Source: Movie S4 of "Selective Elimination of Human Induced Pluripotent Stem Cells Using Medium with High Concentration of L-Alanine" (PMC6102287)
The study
The authors expose cultured undifferentiated human induced pluripotent stem cells (hiPSCs) and several differentiated human cell types to medium containing a high concentration of the amino acid L-alanine, then put them back in normal medium, and compare how the cells respond. They also vary the temperature.

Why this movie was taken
It is one of four movies covering two medium changes (into L-alanine medium, and back to normal medium) at two temperatures (37 °C and 4 °C). This one covers the change back to normal medium at 4 °C, after 2 h in 1.2 mol/L L-alanine. The cells are 201B7 hiPSCs, grown attached to a laminin-coated surface. Single panel, transmitted light with a phase-contrast look; no fluorescent marker is described for this movie, and the small yellowish spot is not explained. The printed clock runs from 00:00 to 01:19, apparently minutes:seconds as it matches the playback length. Whether the first frame is just before or just after the change is not stated. Scale bar 100 µm.

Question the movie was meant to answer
What, if anything, happens to the size and shape of the cells around the return to normal medium at 4 °C?

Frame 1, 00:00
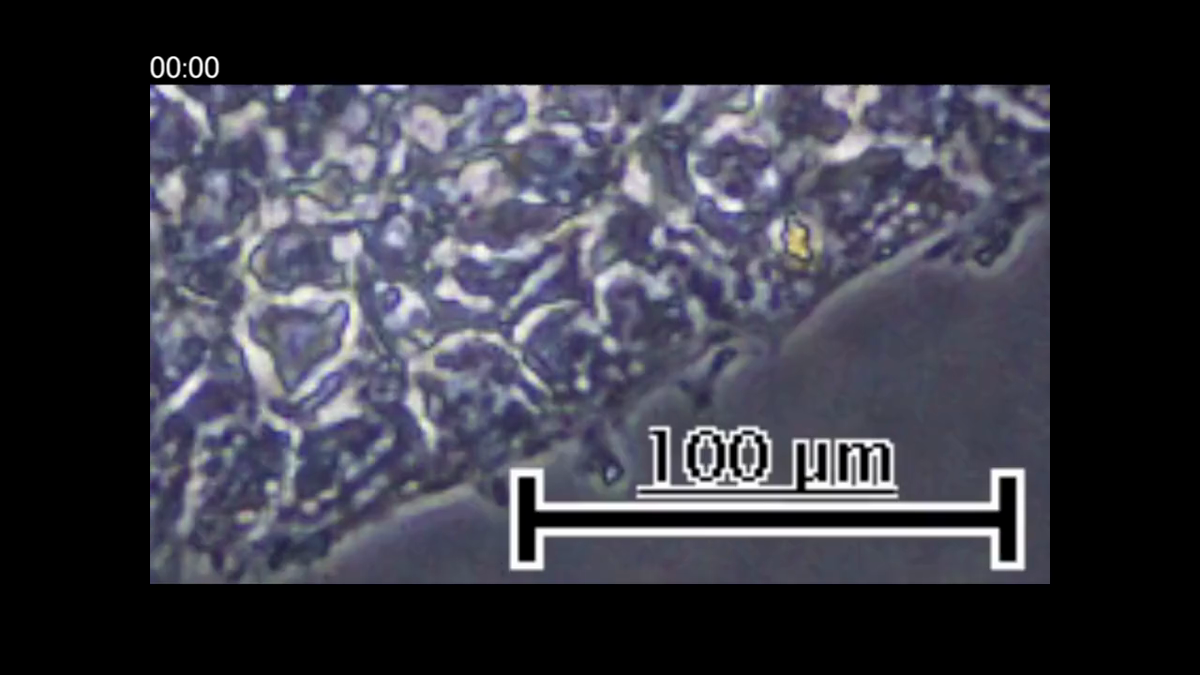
The margin of an hiPSC colony borders bare laminin-coated surface. These epithelial-like cells normally pack tightly, joined by E-cadherin junctions and held to laminin by integrins, and their volume follows the balance of solutes across a membrane that passes water much faster than most solutes. Adding 1.2 mol/L L-alanine makes the medium several-fold hyperosmotic, so water should leave the cells at first. Over 2 h, amino acid transporters, including sodium-coupled ones, could carry alanine inward. Return to normal medium reverses the gradient: water should re-enter, and any accumulated alanine would drive swelling beyond the original volume, perhaps to rupture. Cold should slow carriers and pumps strongly, and it slows water too: COS-7 cells took 610 s to finish hypotonic swelling at 0 °C against 155 s at 22 °C (PMC3161049).

The cells are contracted: many bodies are dark, granular and angular, one nearly triangular, with broad bright bands separating neighbours. The paper's companion movie of alanine addition at 4 °C shows this same colony before and during shrinkage. There the triangular cell was fuller, with bands of about 2 µm against 4 to 5 µm along its left and upper sides here, and the thin cytoplasm turned granular as water left. Phase halos add to these widths. The colony remains attached, with a continuous margin along much of its edge.

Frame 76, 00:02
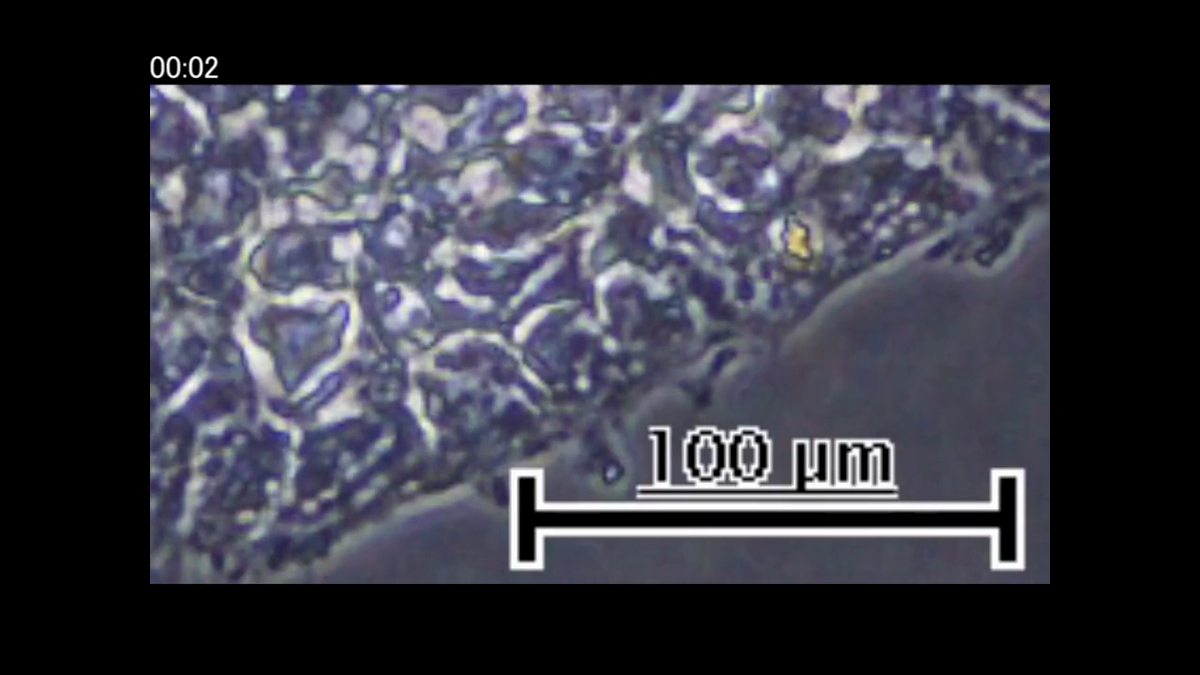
The colony's cells keep their contracted shape over these two seconds, with no visible swelling, rounding, blebbing or rupture. The triangular cell keeps its angular outline and broad bright surround, the granular cells at the margin keep their texture, and the colony edge stays attached in the same place.

This stability does not yet show whether alanine entered the cells. If normal medium has not reached them, the hyperosmotic alanine outside would simply be holding them at their reduced volume. If it has, water may be entering too slowly to move a boundary visibly in two seconds. Osmotic volume changes in mammalian cells usually take tens of seconds or longer, and cold also lowers the membrane's water permeability, though less than it slows carriers. What the frames do argue against is an immediate, explosive lysis within this interval.

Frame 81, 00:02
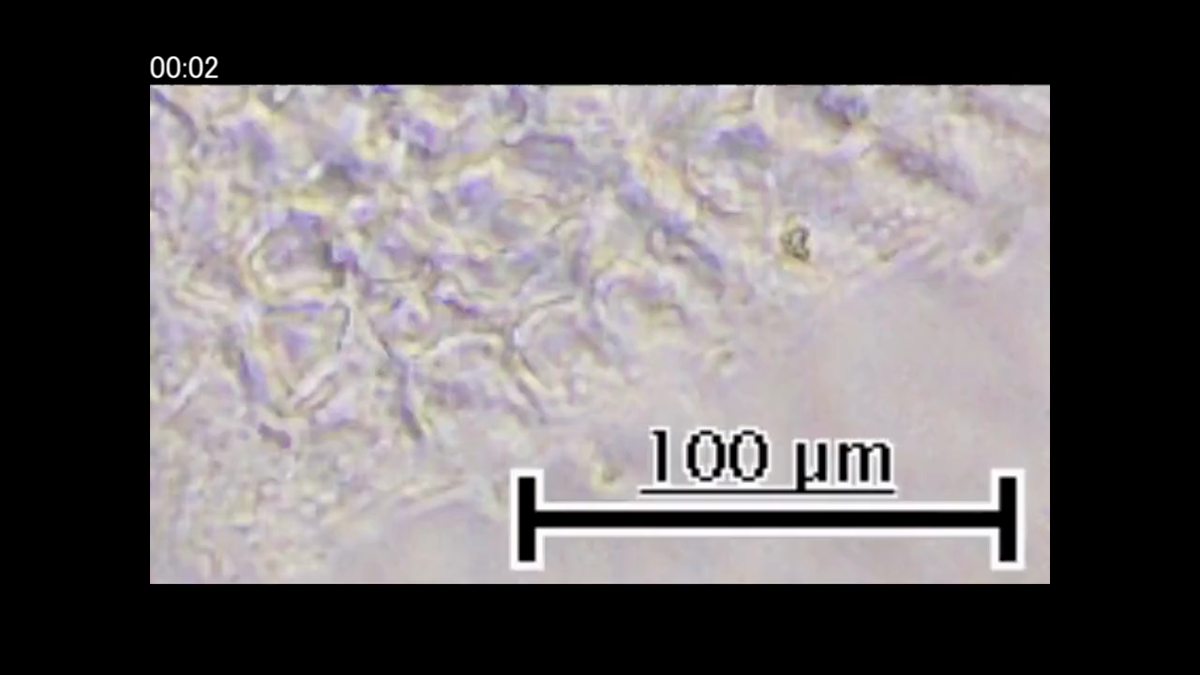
The cells are probably having their medium exchanged at this moment, and they show no clear change of shape in response yet. Within the same clock second the bare laminin-coated surface brightens along with the colony, and the dark cytoplasm and margin halo fade together. Lysis or swelling would not alter cell-free areas, so this is most likely a moving liquid surface disrupting the phase contrast. The paper's three companion movies of medium changes contain the same kind of flash, and in each the cells change shape only after it, which supports reading it as the exchange. The triangular cell, the curved boundaries of its neighbours and the granular cell near the margin can still be recognised in place, so the colony appears to stay attached.

If so, the contracted cells up to now were still sitting in alanine medium. Dilution of the external alanine should start about now, drawing water inward. Faded contrast could hide small volume changes, so swelling can be judged only once the optics recover.

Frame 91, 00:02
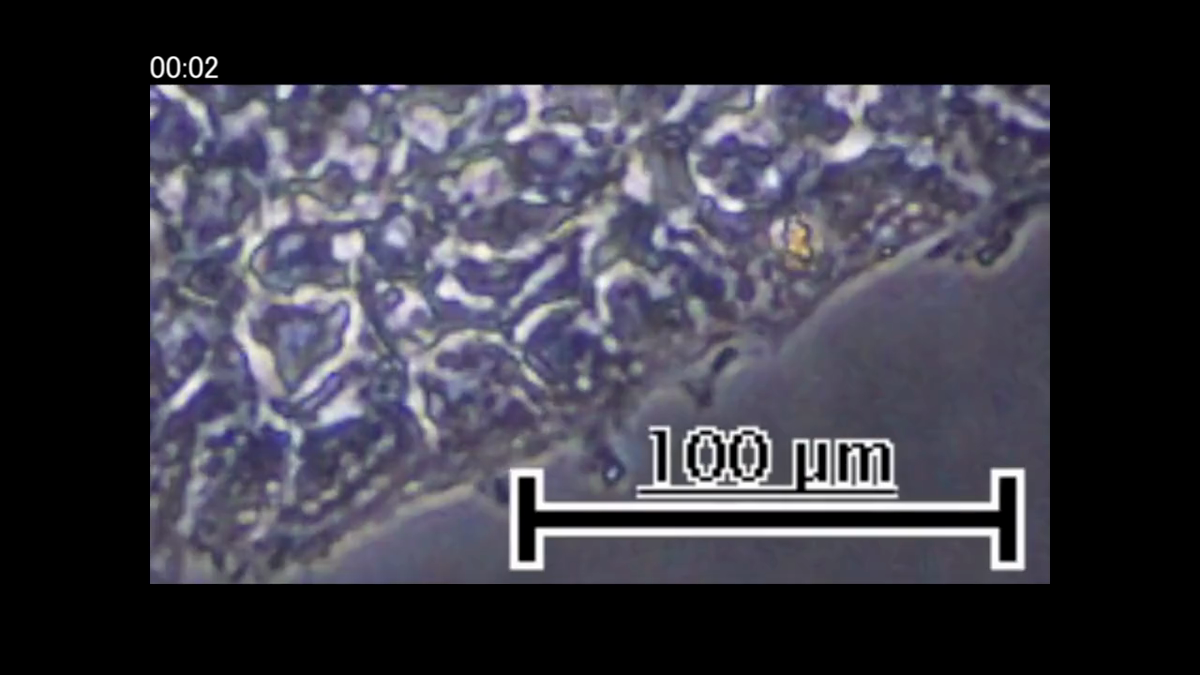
The colony has come through the brief optical disturbance attached and still contracted, with no visible swelling yet. As phase contrast returns within the same clock second, the triangular cell keeps its angular outline and broad bright surround, its neighbours keep their curved boundaries, and the granular marginal cells still end in a continuous edge. The bare surface darkened along with the colony, so the restored dark cytoplasm reflects recovering optics rather than cells concentrating their contents. It also supports the earlier reading that the fade was optical, not lysis.

Cells that stay shrunken just after a probable medium change are not necessarily resisting swelling. Leftover alanine solution near the surface may still be mixing with the normal medium, and water needs time to cross cold membranes. It is also uncertain that the exchange is complete, since a moving liquid surface could mean removal, addition or both. Whether alanine entered during the 2 h remains open; the coming seconds, with clear optics, are the real test.

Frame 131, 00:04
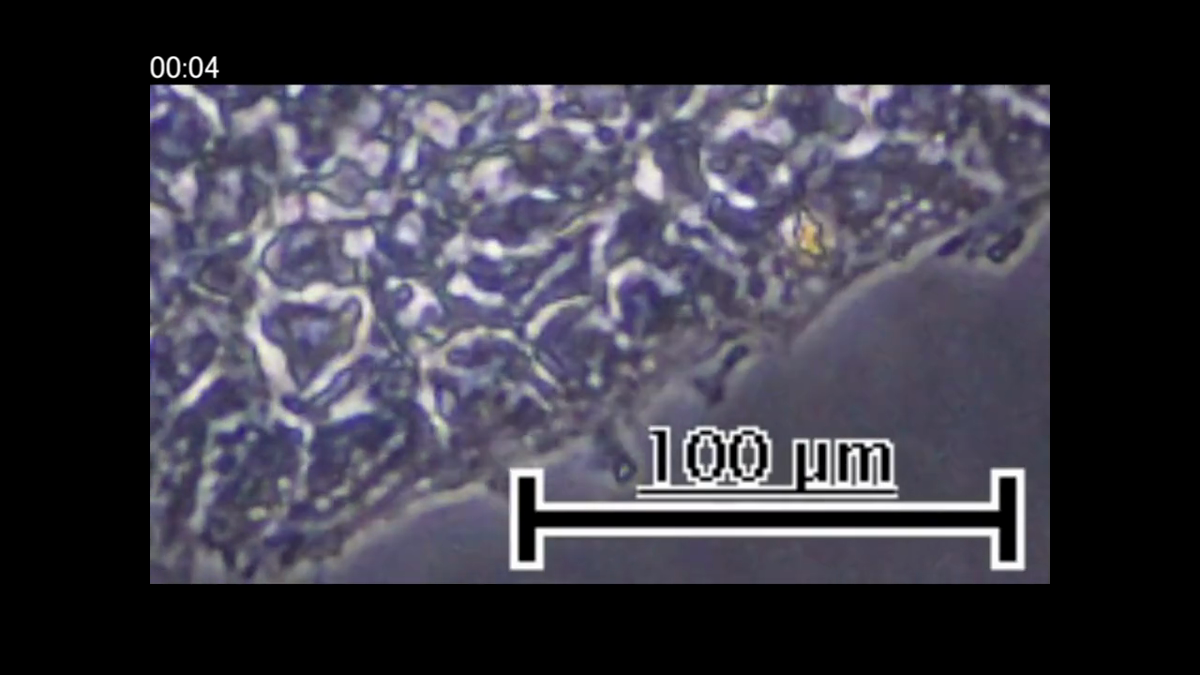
The hiPSCs remain contracted and attached, with no clear swelling over these two seconds. The triangular cell keeps its angular outline and broad bright surround, the latter still about 4.8 µm wide on its left side, and the gaps among its neighbours have not closed. The colony and its margin shift together by about 2 µm, which fits a nudge to the dish or moving fluid better than cell migration or detachment.

The inside of the cells looks hazier at this moment: the oval cell above the triangular one loses some of its bright patch, and the thin marginal cytoplasm pales. This is unlikely to be water diluting the cytoplasm. The same haze appeared just after the flash, cleared, and returned within a fraction of a second, faster than these cells could gain and lose water, so it is probably liquid still moving above the dish. Clear optics in between argue against rapid bursting, but a few seconds is still too short to rule out slower, cold-limited water entry or to tell whether alanine accumulated.

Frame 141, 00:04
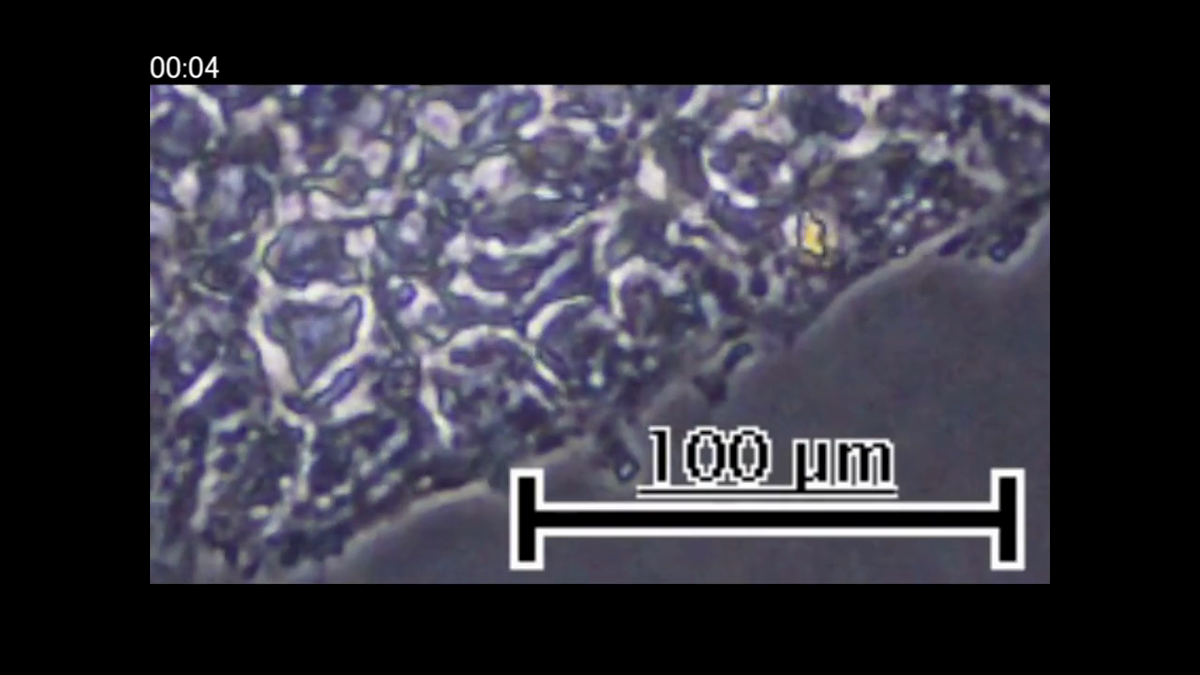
The hiPSCs still show no measurable swelling: the triangular cell keeps its corners and broad bright surround, and its neighbours' curved boundaries have not moved outward or closed the gaps. The colony edge stays attached.

What changes within this clock second is the thin marginal cytoplasm, which goes from a pale, hazy strip back to a darker, mottled one with distinct granules. This is the texture it had before the probable exchange, and in the companion movie of alanine addition at 4 °C the same granules appeared as the cells lost water. Their return therefore marks the passing of a brief optical haze over cells that are still shrunken, rather than a new response. Even if normal medium has arrived above the colony, the cytoplasm has not yet taken up enough water to smooth the granules away.

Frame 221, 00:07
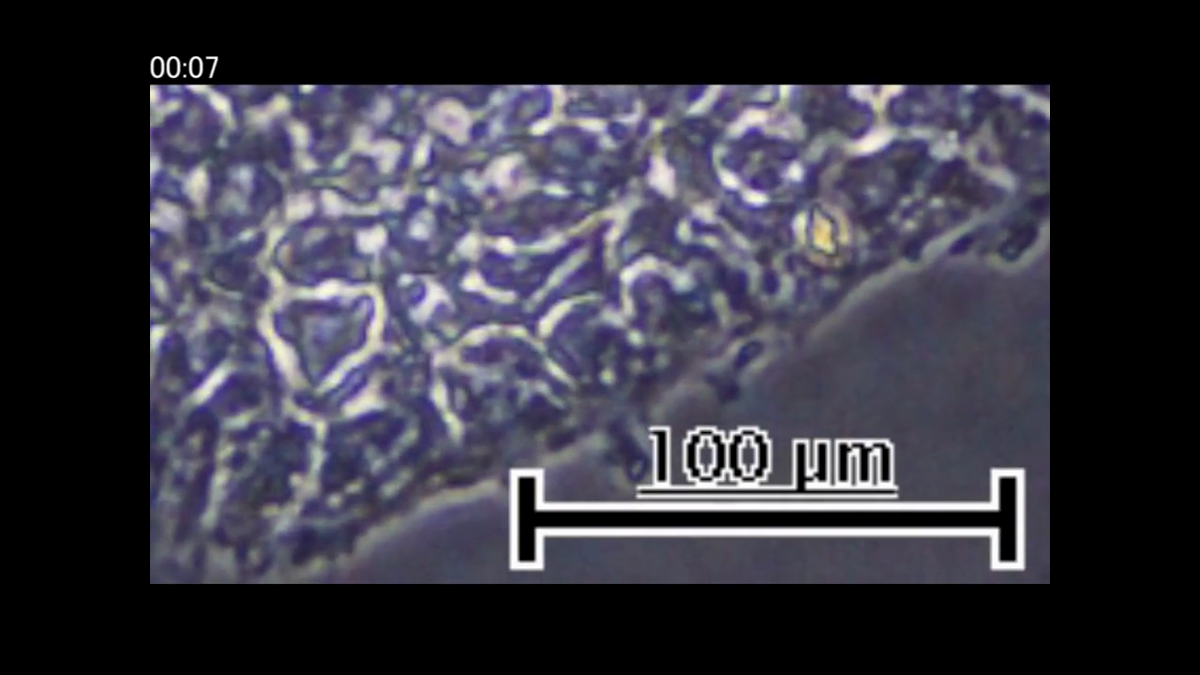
The hiPSCs may be starting to take water back in, though any swelling is still slight. The bright band around the triangular cell thins gradually, mostly along its left and lower-left side, and the pale wedge below it narrows, while the cell stays angular. Normal medium reaching the cells should draw water inward and push neighbours back toward each other, closing the spaces left by shrinkage, at the gradual, one-directional pace seen here. The bright granules in the marginal cell near the yellowish spot also become less distinct, as diluted cytoplasm might.

A slow focus change would thin halos and soften granules too, and most gaps remain open, so this is a hint rather than proof. The whole colony, including its edge, shifts about 2 µm together, which is drift rather than cell movement. No cell blebs or bursts. Refilling toward original volume needs no stored alanine; only swelling beyond it would suggest accumulation.

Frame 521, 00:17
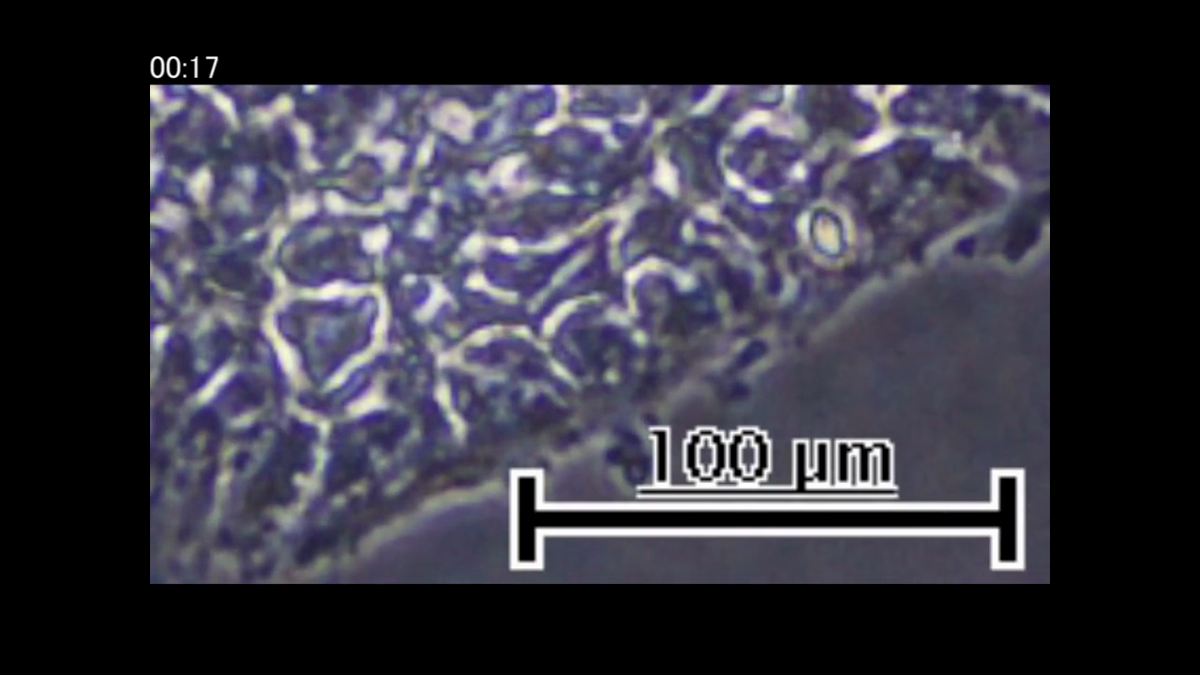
The hiPSCs are probably taking up water slowly, but they are still far from closing the spaces left by shrinkage. The triangular cell stays angular, while the bright band along its left side thins from about 4.2 to 4.0 µm and its dark rim fills slightly outward. The granules in the thin marginal cytoplasm and in the large cell beside the yellowish spot fade gradually into a smoother texture. Incoming water would dilute and thicken the cytoplasm, softening granules before boundaries move far.

The yellowish spot changes over the same seconds from a sharp, irregular shape to a paler, ringed oval. In the companion movie, the same spot went the other way as alanine shrank this colony, so its change follows the medium or the height of the cells under it and need not be random focus drift, though optics may still contribute. Most gaps stay open, and I see no blebs, rupture or detachment. In the 37 °C companion movie, cells had already rounded up this soon after normal medium. The restraint here favours slow, limited water entry, as cold membranes might allow, but does not yet exclude stored alanine.

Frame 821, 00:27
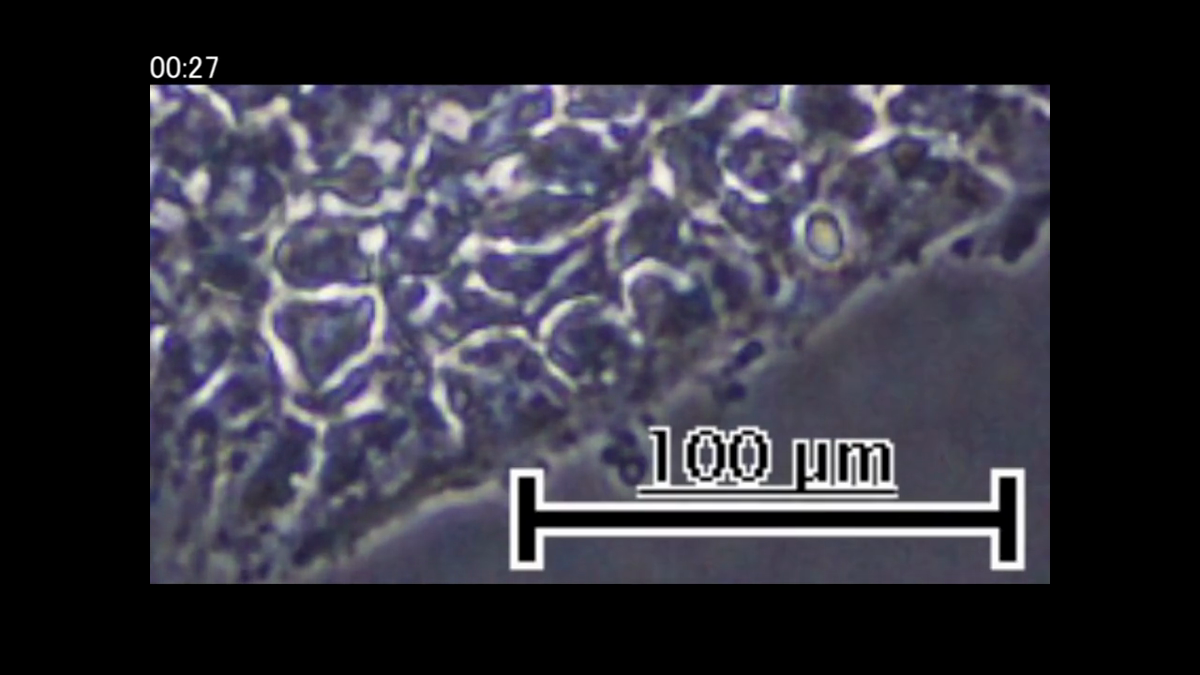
The hiPSCs go on refilling slowly, and over these ten seconds the process has become easier to see. The bright band on the triangular cell's left side narrows from about 4.0 to 3.6 µm and the one separating it from the oval cell from 3.4 to 3.0 µm, while the branched space to its right loses nearly a fifth of its bright area. The bands stay as bright as before while they narrow, as expected if neighbours are swelling back toward each other; blur would widen and dim them. The triangular cell nevertheless keeps its corners, and most spaces are still open.

Inside the cells, the triangular cell's paler centre darkens, and granules in the marginal cytoplasm and the large cell beside the yellowish spot blur into a smoother texture, while a few rounded dark bodies stand out there. Dilution of the cytoplasm explains this best, because the same cell had smooth cytoplasm with rounded dark bodies before alanine in the companion movie.

No cell blebs or bursts. Normal medium has evidently reached the cells, and water is entering at a pace that fits cold membranes. Whether they hold extra alanine cannot be judged while they are still below their original size.

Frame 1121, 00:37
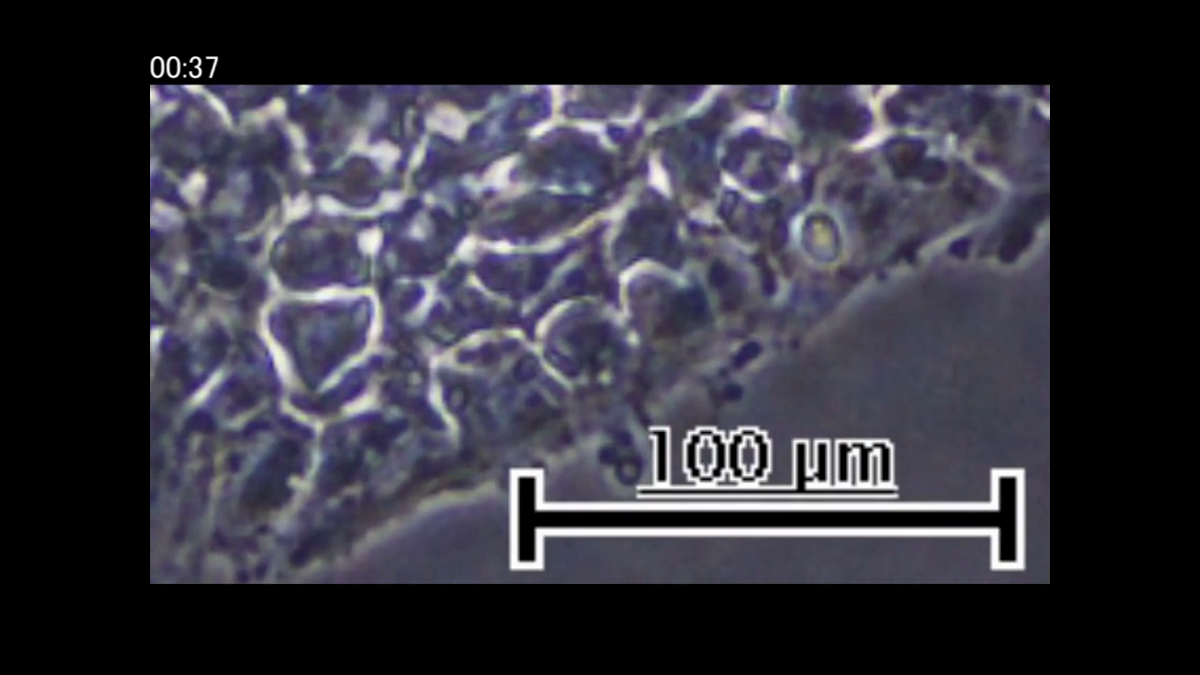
The hiPSCs are refilling steadily across the colony. The bright band on the triangular cell's left side narrows to about 3.2 µm and the band above it to about 2.8 µm. Just right of it, a rounded dark body pushes into the branched bright space, whose bright area falls by about a fifth. In the companion movie a cell with a clear ringed body filled this spot before alanine, so this is probably that cell taking back its place as water returns. Across the colony, bright areas fall from about 18% to 15% of the field of cells, so the change is general and not confined to one group.

The narrowing is uneven: the band on the triangular cell's right side hardly changes. The triangular cell keeps its corners, and the margin stays attached. I see no rupture or general ballooning. At this time in the 37 °C companion movie, the gaps had largely closed and round blebs were emerging at the colony edge. The slower, tamer response here fits cold-slowed water entry into cells with little extra alanine, but cells still below their original size could not yet show an excess.

